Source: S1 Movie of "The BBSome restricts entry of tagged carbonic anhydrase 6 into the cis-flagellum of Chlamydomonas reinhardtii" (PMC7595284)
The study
The authors examine carbonic anhydrase 6 (CAH6), a flagellar protein, in the two-flagellated green alga Chlamydomonas reinhardtii, and ask whether the BBSome, a protein complex that travels through flagella by intraflagellar transport, affects where it is found. The cis-flagellum is the one nearer the single eyespot (younger basal body); the trans-flagellum is the other (older basal body).

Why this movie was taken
To view tagged CAH6 in live cells with and without an intact BBSome. Left: cah6 mutant expressing CAH6-mNeonGreen (control, BBSome intact). Right: bbs1 cah6 double mutant expressing the same fusion (BBSome defective). The movie opens in brightfield, focused on the eyespot (labelled 'eye'), moves to the focal plane of the flagella, then switches to TIRF illumination, in which the white signal is CAH6-mNeonGreen. The cis- and trans-flagella are labelled. Images were taken at 10 frames/s and play at 2× speed; the printed timer counts seconds, 0.0 to 13.5. No scale bar is visible.

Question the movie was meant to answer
How is CAH6-mNeonGreen distributed in the cis- and trans-flagella of each strain, and how does the signal behave over time?

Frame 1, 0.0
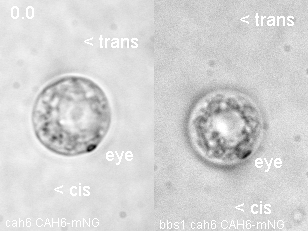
Each of these two Chlamydomonas cells carries two flagella that grow from basal bodies of different ages, and the eyespot tells us which is which. The eyespot is a patch of carotenoid-rich granules against the chloroplast envelope, placed by a microtubule rootlet of the younger basal body, so the flagellum nearer it is the cis one. In both strains the eyespot stands out as a dense, absorbing patch at the cell edge, so losing BBS1 has not prevented this cell from forming one or the asymmetry it marks. The granular ring around a clearer centre is probably the cup-shaped chloroplast and surrounding cytoplasm.

Flagella cannot make protein, so their contents come from the cell body. Intraflagellar transport motors carry trains along the microtubules to the tip and back, and the BBSome rides them as an adaptor; in other work it mainly removes certain membrane-associated proteins. The experiment asks whether CAH6, a carbonic anhydrase that would interconvert CO2 and bicarbonate, depends on the BBSome for its place in each flagellum.

For now focus lies in the cell bodies, so the flagella are not resolved, and brightfield says nothing yet about CAH6-mNeonGreen.

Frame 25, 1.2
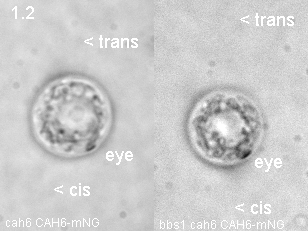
Neither cell visibly changes its organization over this 1.2 s. The control cell's granules and eyespot keep the same general layout for about a second, then soften and rearrange all at once as focus moves to another level of the cell; a real reshuffling of chloroplast and cytoplasm would not be so abrupt. The bbs1 cell looks almost the same throughout.

What the interval does show is that both cells are held still: neither body swims or turns, and each eyespot stays on the same side, so the cis and trans assignments should still hold when the flagella come into view. Probably both flagella are stuck to the glass by their membrane glycoproteins, as in other gliding Chlamydomonas preparations, which would bring them within reach of TIRF. The rounded grey body in the control cell's clear centre may be the nucleolus inside the nucleus, though brightfield cannot confirm it. CAH6 remains unseen.

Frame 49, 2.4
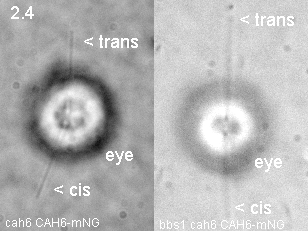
Each cell holds its two flagella out straight in nearly opposite directions on the glass, the posture of gliding Chlamydomonas, which supports the earlier guess that they adhere. In other work, retrograde IFT motors pull on membrane glycoproteins gripping the surface to drive gliding. Neither cell body travels here, so opposing pulls may balance, or the motors may simply not be engaged.

The control's flagella sharpen from about 1.8 s and by 2.2 s can be followed beneath the cell toward its centre, so its flagella-bearing end probably faces the glass. The bbs1 flagella emerge only faintly by 2.4 s, the trans more clearly than the cis, but both are present: this cell built two flagella without an intact BBSome, so any CAH6 difference need not reflect a missing flagellum. The eyespots and granules fade only because focus has moved to the flagella. CAH6-mNeonGreen is still not visible.

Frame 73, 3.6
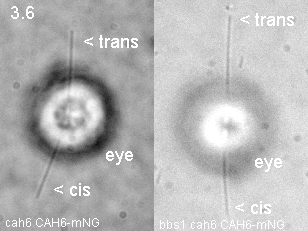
The bbs1 cell has two well-formed flagella pressed along the glass: within about 0.2 s of the last note both sharpen together into straight, continuous shafts and then stay put. The faintness of its cis-flagellum at 2.4 s was therefore a matter of focus, not a weaker or stunted organelle. Without an intact BBSome this cell still built both flagella and adhered by them, which fits other work in which *Chlamydomonas* bbs mutants assemble flagella of roughly normal length but mislocalize some of their membrane-associated proteins.

For the remaining second neither strain beats, bends or glides visibly. Adhesion probably suppresses bending, though the axonemal dyneins could also simply be quiet. IFT may well be running inside, but this brightfield view does not resolve trains, and CAH6-mNeonGreen remains unseen. With cis and trans shafts both lying near the glass in each cell, TIRF should be able to sample all four.

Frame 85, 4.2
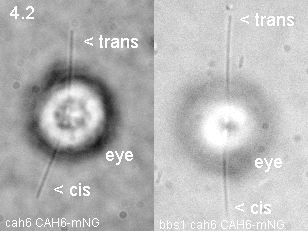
Neither cell visibly changes over this 0.6 s. All four flagella stay straight and in place, and both cell bodies hold their position. Intact *Chlamydomonas* flagella beat at roughly 50 cycles per second, so at 10 frames/s a beating flagellum would smear into a fan. The sharp shafts in both strains therefore mean that neither pair is beating.

Neither cell is gliding either. In other work two-flagellated cells glide at about 0.9 µm/s (PMC3679542), which would have moved a cell by around half a micrometre in this time, but neither cell has shifted measurably since its flagella came into focus. Gliding comes in bursts separated by pauses, so these cells may simply be paused, with the membrane adhesions on the two flagella holding against each other.

IFT can continue in such stationary flagella, so stillness does not mean that transport has stopped. Brightfield still tells us nothing about CAH6, but the stable posture means that signal moving along a shaft under TIRF could be read as movement within the flagellum.

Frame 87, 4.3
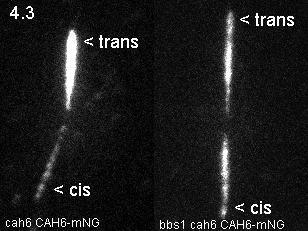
The control cell holds CAH6 very unequally: CAH6-mNeonGreen saturates most of its trans-flagellum, while the cis-flagellum carries only a faint, grainy signal, lower by a factor of at least three to four. The bbs1 cell lacks this bias, with cis and trans shafts of equal average brightness. The sudden appearance is the switch to TIRF, so these distributions already existed.

Two flagella sharing one cytoplasm can differ this much only if entry, retention or removal differs between them. The BBSome probably helps create that difference. Whether the mutant has gained CAH6 in cis or lost it from trans cannot be read from brightness compared between the cells, because the panels differ in background haze and probably in exposure; the cis-trans ratio within each cell is the safer measure. CAH6 clearly can enter flagella without an intact BBSome.

TIRF reaches only about 100–200 nm from the glass, so uneven adhesion could explain the patchiness along the mutant shafts and the dark gap near the bases, and CAH6 in the cell body would go unseen.

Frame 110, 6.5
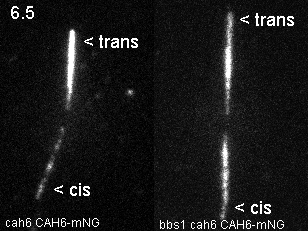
The control cell keeps CAH6 strongly trans-biased: its trans-flagellum still saturates the image at 6.5 s, while CAH6-mNeonGreen in the cis-flagellum resolves into a few puncta. These do not all behave alike. One near the base holds its place throughout, another near the tip holds its place from 5.8 s, and between them a brighter one wanders over short distances just beyond mid-shaft. None runs along the shaft at the 2–3 µm/s of IFT trains measured in other work (PMC5703605), which would carry a train across most of a flagellum in this time. Tethered or slowly diffusing clusters fit better than cargo riding trains, though contact with the glass could also hold some in view.

The trans signal narrows mainly between 5.5 and 5.8 s, as the cis puncta sharpen. Refocusing explains this better than sudden CAH6 export, since the flagellum keeps its length and lead over cis. The unsaturated cis signal is already fading slowly, probably by bleaching.

The bbs1 cell keeps equal cis and trans signals, brightest along mid-shaft, with only modest dimming toward the cis tip. Its lost asymmetry is thus stable over these two seconds. The isolated spot that appears on the glass beside the control flagella at 5.8 s could be a shed vesicle, though its origin is not seen.

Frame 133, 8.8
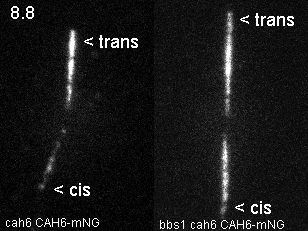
The control cell keeps its strong trans preference while CAH6-mNeonGreen fades in both flagella. The trans-flagellum is visibly weaker from about 7.3 s, when less of it is saturated, and the former bar resolves into bright segments separated by weaker gaps; the fainter cis-flagellum has been fading since imaging began. Trans keeps roughly four to five times the cis signal. Its length holds and no depleted front spreads from base or tip, so photobleaching probably dominates rather than export of CAH6. The segments suggest that CAH6 is clustered or unevenly spread along the membrane, although uneven contact with the glass would look similar.

In the cis-flagellum the brightest cluster, about two-thirds of the way out, flares from about 7.0 to 7.5 s, perhaps as clusters coincide, then creeps toward the base by less than a tenth of the shaft by 8.8 s. That is far slower than an IFT train, so diffusion is likelier. The distal third of cis loses more than half its signal after 7.3 s while the basal third fades less. Even bleaching would not do this; the tip may have lifted slightly from the glass, or its few clusters may have moved or bleached.

The bbs1 cell remains nearly balanced, with patchiness in both flagella and much less dimming. The isolated spot beside the control keeps nearly constant brightness and place until it vanishes within 0.1–0.2 s at about 7.0 s, more like detachment or a final bleaching step than gradual fading.

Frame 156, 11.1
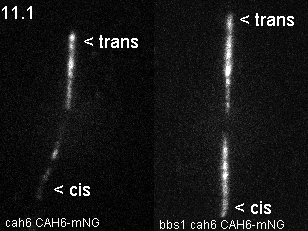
The control cell's remaining CAH6 is being redistributed within its flagella even as total signal fades. In the trans-flagellum, a bright concentration of CAH6-mNeonGreen holds in the distal part until about 10.4 s, then spreads baseward, so that mid and distal thirds are alike by 11.1 s, while finer beads rearrange within a few tenths of a second. Because the shaft itself stays put, fixed patches of glass contact cannot be the whole explanation; mobile clusters fit better, probably mostly diffusing, though small height fluctuations could contribute and some IFT within so dense a signal cannot be excluded. The overall dimming spans the shaft, so bleaching remains likelier than export.

In the cis-flagellum a cluster near mid-shaft moves slowly toward the base and is the one prominent cluster, in the basal half, at 11.1 s. It covers less than a fifth of the shaft in 2.3 s, whereas an IFT train would cover nearly half the shaft or more, and this again favours diffusion. Trans still carries four to five times as much signal as cis: both have faded together, so the bias itself is not narrowing.

The bbs1 cell keeps comparable signals in both flagella, and its cis tip brightens slightly, through CAH6 arrival or closer contact.

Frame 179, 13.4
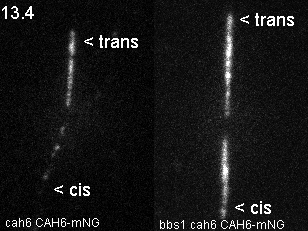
The control cell keeps its cis-flagellum poor in CAH6 to the end: CAH6-mNeonGreen goes from one main cluster to three sparse puncta by 13.4 s, one near the base and the outermost about three-quarters of the way to the tip, while the trans shaft stays continuously filled though dimmer. The distal third of cis is now almost dark, although the basal third keeps most of its starting signal, so what CAH6 remains visible in cis lies mainly toward the base. Segments along the trans shaft keep reshuffling, so CAH6 is probably mobile within it, yet the two flagella do not even out.

The bbs1 cell still fills both flagella; a bright mid-shaft patch in its cis-flagellum strengthens and shifts slightly toward the base, which suggests local rearrangement there too. The simplest reading is that the intact BBSome keeps CAH6 out of the cis-flagellum, by limiting entry or by exporting what enters; this movie shows established distributions and cannot separate the two.

Bleaching probably explains the control's fading: since 5.8 s its cis- and trans-flagella have each lost a little under 60% of their signal, against 10–20% in the mutant. Equal illumination should bleach both strains by similar fractions, so the exposures may differ.

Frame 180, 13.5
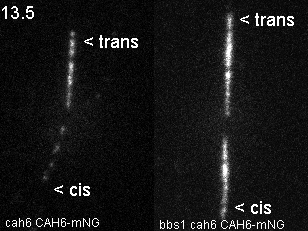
Neither strain's CAH6 distribution changes meaningfully in this last 0.1 s. The control's cis-flagellum still holds only sparse CAH6-mNeonGreen puncta: the one near the base and the outermost, about three-quarters of the way to the tip, stay put, the middle one weakens, and a faint spot appears between it and the outermost. An IFT train at the usual 2–4 µm/s would cover only about 0.2–0.4 µm in this time, so that spot is probably flicker or a cluster coming closer to the glass, and I would not call it transport.

The same caution applies to the control's trans-flagellum, whose segments look more beaded now. Dim, bleached signal fluctuates between neighbouring frames, so this single step says nothing about mobility; the case for mobile CAH6 rests on the slower shifts that could be followed over a second or more.

The cis–trans difference is firmer. In the control, trans still carries about four times the cis signal after both have bleached, while the bbs1 cell keeps both flagella filled throughout. In this pair of cells, CAH6's trans bias accompanies an intact BBSome; the movie does not show whether the BBSome blocks cis entry or removes CAH6 afterwards.

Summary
Each cell's two flagella share one cytoplasm, but differ in basal-body age; the eyespot lies on the cis side. Their proteins come from the cell body, partly by IFT, with the BBSome as an adaptor. From 0.0 to about 1.2 s brightfield shows an eyespot in both strains. By 3.6 s both cells show two straight, adherent flagella that neither beat nor glide, so losing BBS1 did not prevent flagellar assembly here.

TIRF at 4.3 s reveals CAH6-mNeonGreen already distributed. The control's trans-flagellum is saturated, while its cis-flagellum carries faint, grainy signal; the bbs1 cell fills both equally. After refocusing near 5.6 s the control's cis signal resolves into sparse puncta, some fixed and some wandering slowly. Both control flagella fade, probably by bleaching; saturation hides this in trans until about 7.3 s, when it begins to look segmented. Trans stays better filled than cis to 13.5 s. The bbs1 flagella remain comparable and fade little. The simplest model is that the BBSome keeps CAH6 low in the cis-flagellum, by limiting entry or exporting it.

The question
CAH6 is strongly trans-biased in the control cell, by a factor of roughly four to five (a minimum while trans is saturated), and balanced between cis and trans in the bbs1 cell, with a ratio close to one. Both ratios hold from 4.3 to 13.5 s: bleaching shrinks the control's signals but not its bias, and neither flagellum equalizes with its partner. On behaviour, the clearest cis cluster in the control takes about four seconds to shift a quarter of the shaft toward the base, while others stay fixed. An IFT train would cross most or all of the shaft in that time, and no such runs are seen, so slow diffusion and tethering fit better; transport hidden in the dense trans signal cannot be excluded. The movie answers the distribution question clearly for this pair of cells. One cell per strain cannot establish generality, and a bbs1 rescue would be needed to assign the change firmly to BBSome loss.

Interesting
1. The control's cis-flagellum loses its distal signal most: by 13.5 s the outer third is nearly dark, while the basal third keeps most of its signal. The tip may lift from the glass, or CAH6 clusters may wander baseward or arrive near the base as older ones bleach. Confidence in the change is high, in its cause low. A membrane marker imaged alongside CAH6 would report contact, and deliberate bleaching of one half would test resupply.

2. The control's trans-flagellum stays loaded although the same cell has an intact BBSome, so BBSome action on CAH6 may differ between flagella, or trans may retain CAH6 by binding it. Confidence in the asymmetry is high, in its cause low. Compare BBSome traffic and CAH6 recovery after bleaching in cis and trans, and observe CAH6 after mixing control and bbs1 cytoplasm in mating zygotes.

3. Both control flagella fade by nearly the same fraction, a little under 60% from 5.8 s to the end, against 10–20% in the bbs1 flagella. That both fade alike despite their different loads points to bleaching under stronger illumination; faster resupply in the mutant is possible. Confidence in the difference is high, in a biological cause low. Image both strains in one field, then measure bleaching and recovery.

